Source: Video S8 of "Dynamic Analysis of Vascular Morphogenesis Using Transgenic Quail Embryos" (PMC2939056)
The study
The authors made transgenic quail, Tg(tie1:H2B-eYFP), whose endothelial cells have fluorescent nuclei, and film living embryos in whole-embryo culture to follow how these cells behave while the first blood vessels form.

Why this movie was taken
It is part of the description of the forming paired dorsal aortae, comparing two depths. Bright spots are H2B-eYFP nuclei of endothelial cells; no treatment is mentioned. Left panel: dorsal image plane. Right panel: ventral image plane, 50 µm away. Centre: the two superimposed, ventral red, dorsal blue. Each movie frame is a moving projection of 4 time points 10 min apart, so one moving nucleus can appear as a short row of spots. Images are in a somite-attached frame of reference, so motion is relative to the somites. It appears to be widefield epifluorescence. Exact stage, total duration, head-tail orientation and lateral scale are not stated for this movie; no clock or scale bar is visible.

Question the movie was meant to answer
How do endothelial cells move within the walls of the dorsal aortae, and does their movement differ between the dorsal and ventral planes?

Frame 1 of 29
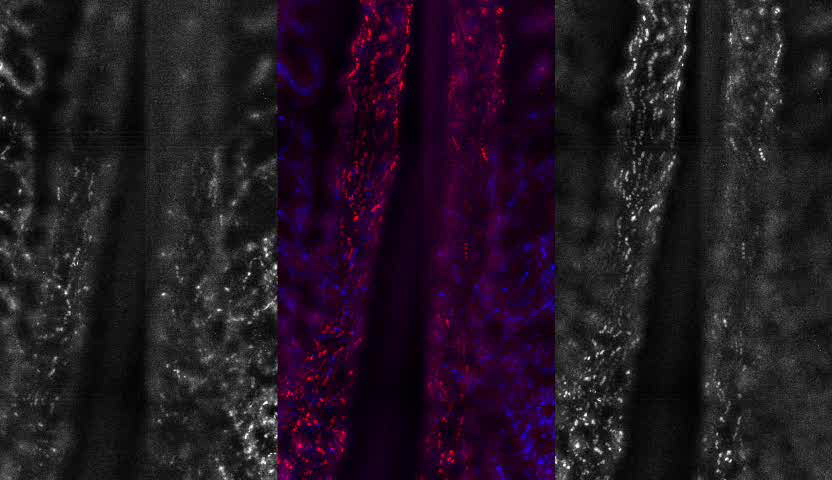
The paired dorsal aortae are the embryo's first large arteries, running either side of the midline (notochord and neural tube, here a dark, nucleus-free strip) beneath the somites. In birds, angioblasts arise in mesoderm, gather into cords and a plexus, then form a lumen, generally from head to tail. The tie1 promoter drives H2B-eYFP in endothelial cells, so each nucleus marks one cell, while the lumen and cell borders are unlabelled. Comparing planes 50 µm apart asks whether cells in the aortic roof and floor travel differently relative to the somites.

At the start, the aortae are at different stages along their length. In the ventral plane, the sharper aorta has nuclei strung along its medial and lateral edges with others between, as expected of a wall seen face-on. Toward the other end, it gives way to a crowded, less ordered population, probably still assembling, which suggests that end is caudal. The dorsal plane catches only sparse aortic nuclei, mainly in that less mature half, plus plexus cells further lateral. The other aorta is fainter, possibly from tilt or focus rather than fewer cells.

Many nuclei already appear as short rows aligned with the vessel, so endothelial cells are moving along its axis; one projection cannot show which way.

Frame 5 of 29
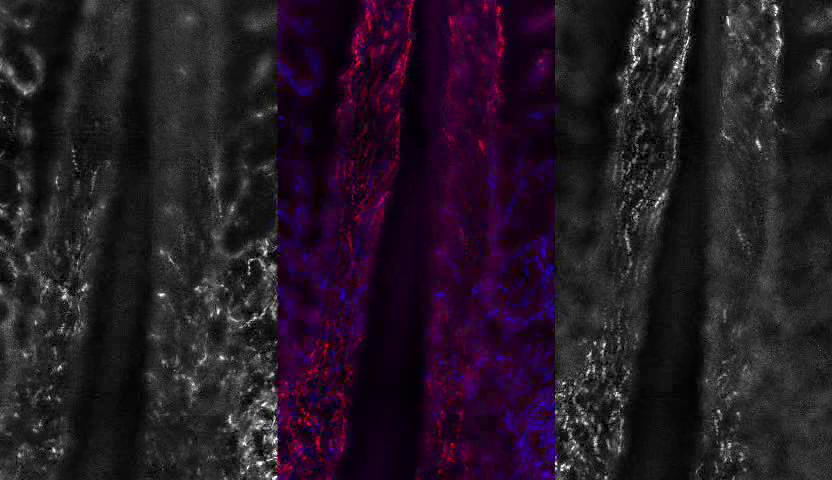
The endothelial cells are migrating headward within the aortic walls at both depths, while the tubes hold their shape. In the more sharply focused ventral wall, each new projection adds a spot at the headward end of a row and drops one from the tail end, so the cells travel almost straight along the vessel with only a slight medial lean. In the partner's ventral wall, a bright nucleus and its neighbours also move headward relative to the somites.

The roof is moving too. Where the dorsal plane catches aortic nuclei, mainly in the less mature half, the moving ones also step headward. Many others in that plane stay nearly in place, so the direction is harder to see there.

Between the ordered segment and the crowded caudal population, ventral nuclei remain sparse, while nuclei at the same level in the dorsal plane have brightened. The aorta is probably continuous here but lies at a different depth, so the ventral gap need not be a break.

Lateral to the less sharply focused aorta, plexus cells form clearer cords around nucleus-free spaces, probably by moving along existing strands; cell division cannot be judged.

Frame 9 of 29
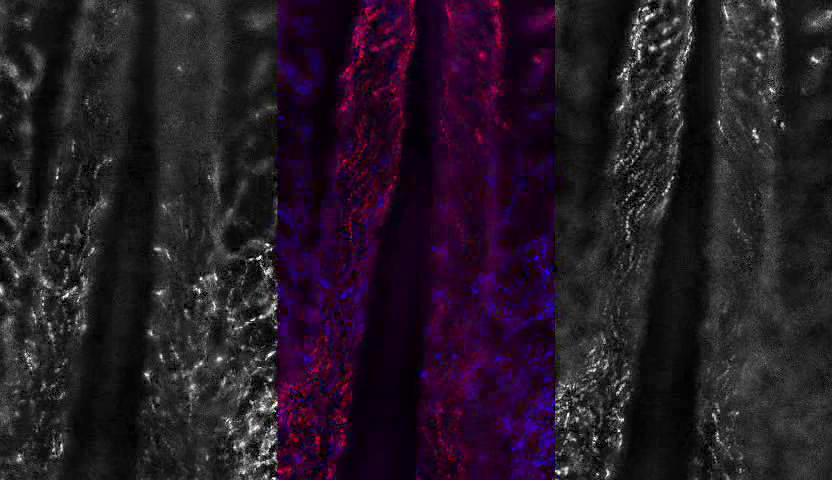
In the ventral wall, endothelial cells are now travelling headward and medially on shared, slanted paths. The nuclei of the ordered segment form neat parallel spot rows, and new spots appear at the medial-headward end, so the direction can be read as well as the slant. The headward component is still the larger. Neighbouring cells probably move as a connected sheet, or the wall may be shearing as the vessel lengthens. In the partner aorta a bright nucleus again shifts headward.

In the roof, two kinds of behaviour separate. Some dorsal nuclei form lengthwise rows and advance straight headward, more slowly than the floor and without its medial slant. Meanwhile two bright spots on the medial edge of the other aorta stay almost fixed relative to the somites, and another appears further caudally along that edge at a similar spacing. Regular spacing suggests a segmental structure, perhaps sites where intersomitic vessels join the aorta, rather than randomly slow cells; no vessel is resolved here.

Lateral plexus cells still make beaded rows along cords, whose nucleus-free spaces persist, consistent with migration along existing strands.

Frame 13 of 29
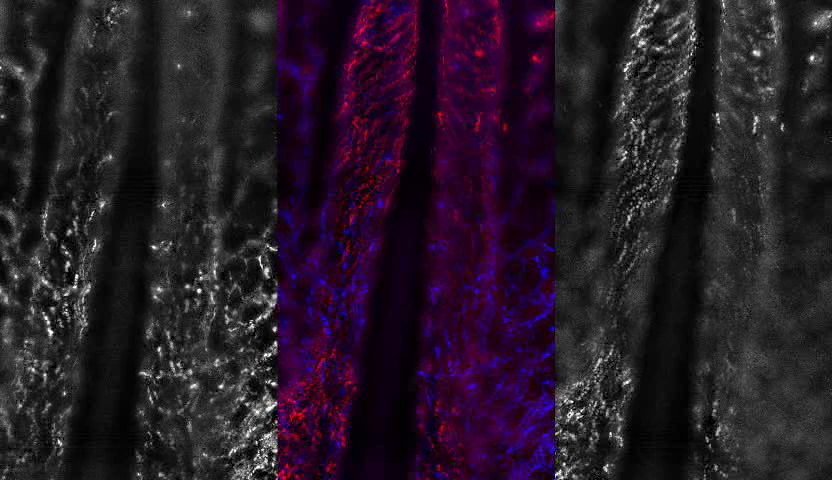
The two faces of the aortae continue to behave differently. In the sharper ventral wall, endothelial cells keep advancing headward and medially along their shared oblique course. The rows look less distinct by the end of the interval, but each new time point still moves the nuclei about as far as before, so the sheet has not slowed; crowding of neighbouring tracks or a small focus shift is more likely. The partner aorta now shows short slanted streaks in its ventral wall too, leading headward and toward the midline from the opposite side, and its bright nucleus has again shifted headward.

In the dorsal plane, more nuclei are visible in the less mature half, and the moving ones advance straight headward at roughly two-thirds of the floor's speed, with no shared medial slant. The bright spots on the partner's medial edge have again stayed almost in place relative to the somites, and similar slow spots are now recognisable along the sharper aorta's medial edge. Migrating cells therefore pass foci that hold a fixed position. Part of the dorsal increase comes from sharper images, so it is weak evidence for recruitment. Lateral plexus cords still enclose nucleus-free spaces.

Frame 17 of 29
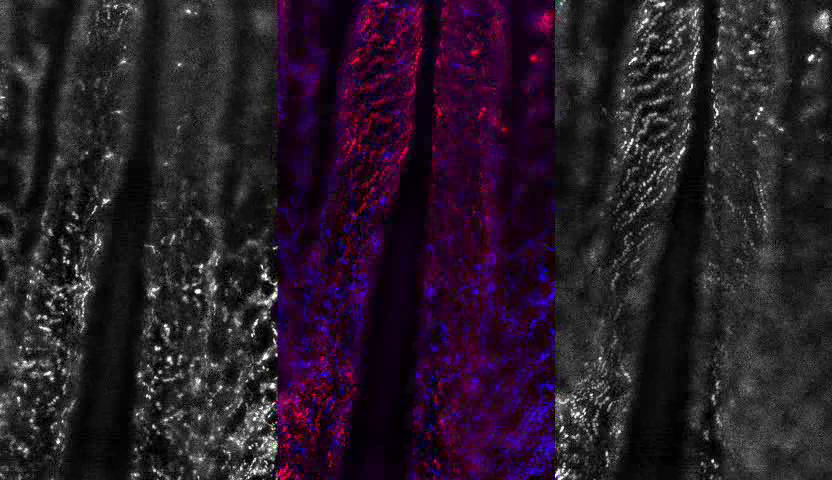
The ventral endothelial cells are turning progressively toward the midline as they move headward, still as a coordinated sheet. Their spot rows are distinct again in the sharper aorta. Headward, the rows bend into wavy, more crosswise tracks because the medial part of each step has grown and the headward part has shrunk; further caudally the cells keep a steeper, more lengthwise course. Neighbours share each bend, which fits cells linked by junctions or carried by a deforming wall; flow could contribute, but none is visible. Fine rows in the partner's ventral wall now slant the opposite way, strengthening the mirror symmetry. A small nuclear group there shifts headward, though a brighter nucleus nearby barely moves, so not every cell follows.

At the same time the two aortae begin to approach. Their medial edges close in on the midline strip headward, which narrows by roughly a quarter over this interval.

In the dorsal plane, more nuclei appear caudally, many as compact spots. Those that move still step headward without turning medially, so the turn is confined to the floor. The added nuclei could reflect local rearrangement, focus or rising reporter; division cannot be resolved.

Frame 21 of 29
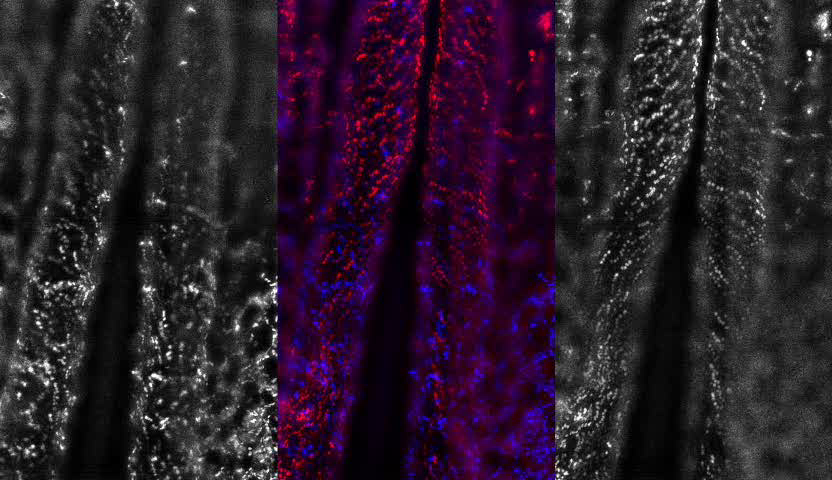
The ventral endothelial sheet now extends further along both aortae. In the sharper vessel, oblique spot rows reach across the formerly thin stretch toward the crowded caudal population, supporting my earlier reading that the aorta was continuous there. The partner's ventral wall has also gained many nuclei, in rows of opposite slant and a column along its medial edge. Ordered walls could be extending caudally as cells join or rearrange, but improved focus or flattening of the vessel would also bring existing cells into view.

Headward, the shared wavy tracks have broken into compact nuclei and short oblique rows. This is not a pause, because the cells still advance at about the same rate and now move more medially than headward. Early in the interval nuclei at both depths and in the lateral tissue jump headward together, a somite-alignment step that helps to break up the rows.

The midline strip between the aortae has roughly halved in width headward. Floor nuclei move toward the midline several times faster than the medial edge itself, so they probably crowd there or pass up into the medial wall.

In the dorsal plane, nuclei now appear further headward in the sharper aorta, still without the floor's medial slant.

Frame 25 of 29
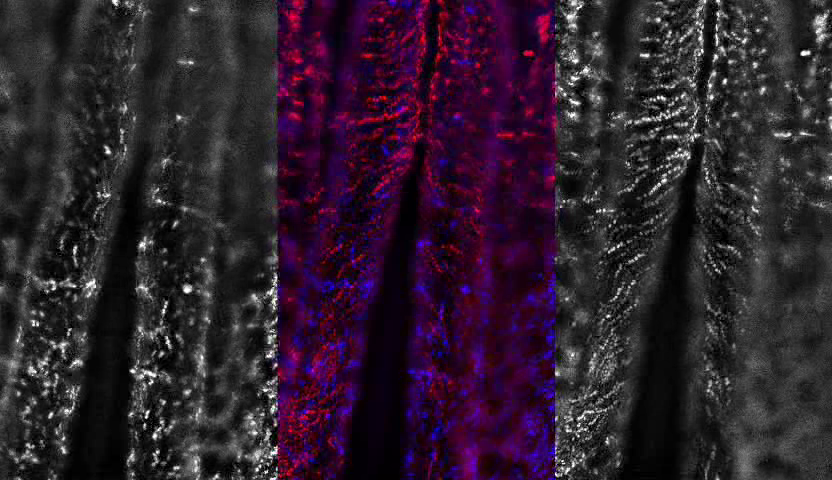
The ventral endothelial cells now travel across the aortae toward the midline in long, shared paths, while the roof does not follow. Headward, the sharper aorta's spot rows have lengthened and turned almost crosswise, with new spots added at their medial ends. Further caudally they stay oblique, leading medially and headward, and the partner's rows mirror that course, so the floors form a herringbone converging on the midline.

Medial nuclei also crowd into the narrow midline gap, leaving it partly bridged at one level, and the narrowing has spread caudally, where the strip has lost about a fifth to a third of its width. The aortic walls are drawing together; paired aortae later fuse at the midline in birds, but fusion is not shown here. Signals lateral to both aortae at this depth move crosswise too, each side toward the midline. Opposite directions on the two sides cannot come from a simple misalignment, so the surrounding ventral tissue probably converges and may carry the aortae with it.

Dorsal cells still step straight headward in short, lengthwise rows, among bright spots that stay put at regular intervals along both medial edges. This is the clearest difference between planes so far.

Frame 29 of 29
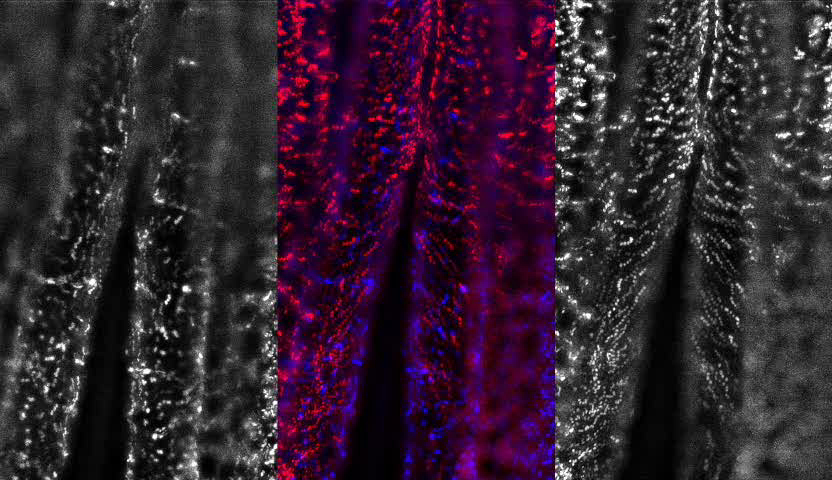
The ventral endothelial cells keep streaming medially and headward, but the clearest motion has moved caudally and into the partner aorta. There, long parallel spot rows now cross the floor obliquely in the mirror direction, while the sharper aorta keeps its slant caudally. Headward, its crosswise rows have shortened to compact nuclei, and here the cells have slowed: their steps are roughly a third smaller than in the previous interval, as they press against the narrowed midline. Roof cells also slow somewhat, so part of the drop may be general.

Where the aortae lie closest, medial-edge nuclei form thin lengthwise rows on both sides of a very narrow gap, and nuclei still bridge it at one level. The nucleus-free strip just caudal to this also narrows, consistent with the floors converging progressively toward the tail, though fusion remains unproven.

Dorsal cells become clearer headward; the moving ones still step headward, while several bright ones hardly move. Overall, the floor behaves as a coordinated sheet moving medially and headward, while the roof moves headward, more slowly and without the medial component. The movie does not reveal whether migration, tissue deformation or flow drives this.

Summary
The paired dorsal aortae are assembled by endothelial cells that keep moving within the vessel walls, here relative to the somites. No clock is shown. Each spot persists for about five frames before dropping out, consistent with one 10-minute time point per frame, so the movie spans about 4.7 hours.

At frame 1, ventral endothelial cells lined the edges of an ordered segment in the sharper aorta, while the presumed caudal population was crowded and irregular. At first the floor cells moved almost straight headward. By frames 9–17 (about 1.3–2.7 h), ventral neighbours shared oblique paths with a growing medial part, and from about frame 13 the gap between the aortae narrowed. By frame 21 (about 3.3 h), the ordered floor was visible further caudally, partly perhaps through focus. Headward paths were nearly crosswise by frame 25 (about 4 h) and had slowed by frame 29 (about 4.7 h), when mirror-image rows flanked a narrow, partly bridged midline.

Moving dorsal nuclei stepped straight headward throughout, among bright spots that stayed nearly fixed. Shared paths suggest that floor cells move as a linked sheet, but active migration, tissue deformation and flow are not separated.

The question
The movie largely answers this. Cells in both planes move headward relative to the somites. Floor cells also move medially, in mirror directions in the two aortae, and this part grows until it exceeds the headward part headward along the vessels (frames 17–25). Roof cells have almost no net medial movement and travel at roughly two-thirds of the floor's speed.

The order in which spots are added shows direction, so this does not rest on row slant alone. Limits remain: head–tail orientation is inferred, there is no lateral scale, the planes do not sample equal lengths of both aortae, and somite alignment is imperfect (a shared jump occurs between frames 17 and 18). The contrast between floor and roof survives that, because alignment affects both planes.

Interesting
First, floor nuclei move medially several times faster than the medial edge of the aorta advances (frames 13–25). They must crowd, leave the focal plane or pass up into the medial wall; the last would make cells circulate around the tube as it slides headward. Tracking single nuclei in 3D from floor to roof would test it. A headward course would be upstream once blood flows toward the tail, and in mouse retina endothelial cells orient and migrate against flow (PMC4401640), but no flow is visible here. Filming embryos before and without heartbeat would separate these.

Second, the gap closes headward before caudally, and ventral signals lateral to both aortae also move toward the midline late in the movie. Bulk convergence of ventral tissue could therefore carry the aortae together before fusion, which in birds follows a move toward the midline (PMC7717972). I am confident of the narrowing, but not of its cause. Tracking extracellular matrix or endoderm beside the nuclei, then ablating floor cells, would test it.

Third, some dorsal spots stay nearly fixed at regular intervals along the medial edges, at similar levels on both sides, while other cells move past. They may be sites where intersomitic vessels join the roof, a guess from spacing alone. Somite-derived cells also enter the avian roof (PMC7717972), so somite contact might anchor them. Imaging somite boundaries together with quail-to-chick somite grafts would test both.

